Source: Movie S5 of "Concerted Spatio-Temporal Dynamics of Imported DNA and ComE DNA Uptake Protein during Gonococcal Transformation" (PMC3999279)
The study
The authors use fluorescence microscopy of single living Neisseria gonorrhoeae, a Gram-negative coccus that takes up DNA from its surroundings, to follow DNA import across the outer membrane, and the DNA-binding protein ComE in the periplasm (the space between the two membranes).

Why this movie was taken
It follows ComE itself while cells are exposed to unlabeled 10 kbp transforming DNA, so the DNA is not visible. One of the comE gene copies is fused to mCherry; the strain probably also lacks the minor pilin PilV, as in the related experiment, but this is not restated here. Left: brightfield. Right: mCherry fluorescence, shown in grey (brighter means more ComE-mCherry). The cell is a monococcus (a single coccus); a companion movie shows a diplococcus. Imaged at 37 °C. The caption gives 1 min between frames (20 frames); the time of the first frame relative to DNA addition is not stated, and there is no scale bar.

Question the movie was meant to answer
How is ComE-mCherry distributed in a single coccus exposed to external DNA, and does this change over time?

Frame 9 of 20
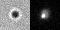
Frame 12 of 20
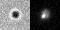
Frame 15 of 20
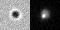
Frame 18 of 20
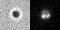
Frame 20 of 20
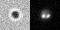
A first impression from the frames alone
The older ComE cluster weakens as a second one forms, as if the two share a limited ComE pool. Seen: the second cluster appears between frames 16 and 17. The first cluster then stays in place but loses its saturated centre by frames 19-20, and the haze dims too, while whole-cell signal falls much less. Inference: ComE may exchange between DNA-bound and free states, so new binding sites draw it from the haze and from the older cluster. If so, each new uptake event would thin the ComE coat on DNA already held. Alternatives are DNA passing from the first site to the second, DNA leaving the first site through ComA at the same time, bleaching, or slight defocus. My notes record a similar dimming in the companion diplococcus.

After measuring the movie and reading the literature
Does a new ComE cluster drain the old?
In one bacterium the dispersed pool of a DNA-binding protein dims just as a second cluster of it forms, but whether the older cluster also gives up protein depends on how the clipped images are fitted, and the one companion cell is ambiguous too.

What could not be tested comes first. No unclipped data, labelled DNA, bleaching experiment or set of aligned cells is available, so exchange of ComE between clusters is untested. The evidence is two cells, each with one second-cluster event.

ComE is a periplasmic protein that binds incoming DNA. In this coccus it is dispersed, gathers into one cluster at frames 5-7 and forms a second between frames 16 and 17. The first reader proposed that the second weakens the first because both share a limited pool.

The haze does dim when the second cluster appears, in a fit-free measure and in a template fit (t about -5, though placebo breaks reach +3). Its fitted loss, about 1000-1400 units, is near but below the new cluster's gain, 1300-1700. Free ComE is thus the likely main source.

The older cluster is less clear. It fades from about frame 9, and in the template fit that trend accounts for its later level: the extra step is -1.0 +/- 8.7 grey levels, alike in other windows. The same fit recovers simulated losses of 10-30%. But a free-shape fit gives a 28% loss with flat haze, and a fixed aperture, nearly flat before, drops about 10%. Part of the aperture drop is haze. Fading saturation is no guide, since haze loss alone can cause some of it. So the older cluster's loss is unresolved: the template fit leans against it and the other two measures lean towards it.

The companion diplococcus is ambiguous. In absolute flux its older cluster holds until frame 23, loses about 27% as the second grows, then nearly stabilises. Divided by whole-cell brightness, which rises and falls in that period, there is no such break; the older cluster also shifts inward. Movement of DNA towards the septum, which the paper reports, or a focus change could explain it.

The paper already states that fluorescence decays elsewhere as a focus forms, that ComE is mobile and captured by DNA, and that ComE limits how much DNA is held. It calls the foci stable, yet Fig. 9b plots the first peak falling while the second rises. In Vibrio, ComEA is mobile and its focus splits into subclusters; exchange of bound with free protein is known in vitro for other proteins.

Conclusion: supply from the dispersed pool is supported in this one cell and essentially already in the paper. A cost to the older cluster is possible, but not shown.

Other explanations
1. Older cluster also gives up bound ComE (exchange), about 30%. For: free-shape fit and aperture in S5; S4 absolute flux -27% with fit bias about 2%; Fig. 9b raw profiles. Against: template fit step near zero in S5; normalised S4 shows no break.
2. DNA with its ComE passes from first site to second: about 30% for S4, 10% for S5. For: in S4 the second cluster lies near mid-cell and the first shifts inward; the paper reports DNA relocating to septa; Cy3-DNA signal extends over the contour in S2/S3. Against: in S5 the older cluster keeps its place.
3. Focus change or small rotation: about 30% contribution in S4 (whole-cell signal rises and falls), 15-20% in S5. Against in S5: localised gain, brightfield little changed.
4. Bleaching: may add to the slow fade; cannot make a one-frame haze change; S4 late decline about 0.2% per frame. Under 10% as cause of the step.
5. DNA leaving through ComA at the same time: not testable here, about 5%.

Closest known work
Nearest: PMC3999279 (source, opened): same cells; haze depletion, mobile and limiting ComE stated; decline of the first focus plotted for S4 but not discussed. What is left as new would be only a cost to the older focus, which is unproven here. PMC3879209 (Vibrio ComEA-mCherry, passages opened): ComEA mobile by FLIP; one large focus, then subclusters separate and spread to uniform. Same: redistribution; differs: splitting and dispersal, not two standing foci. PMC3912175 (RPA in vitro, passages opened): bound protein exchanges with free protein, cited also for Fis and HU; not ComE, not in cells. PMC13168374 (Geobacillus ComEA, passages opened): condensation depends on coating density; no competing foci in cells. PMC8262900 (search abstract only): B. subtilis ComEA does not redistribute dramatically.

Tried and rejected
Free-shape disc plus Gaussians: haze and spot terms trade off, so a haze template with fixed spot width was preferred; the choice matters, because the free fit gives the opposite split, and the template itself assumes the haze keeps its frame 1-4 shape. Saturated-pixel count as a measure: rejected after simulation. S4 normalised by whole-cell signal: removes the break, left as ambiguous. Ten literature searches, open papers by title and abstract only, found no test of exchange between ComE foci.

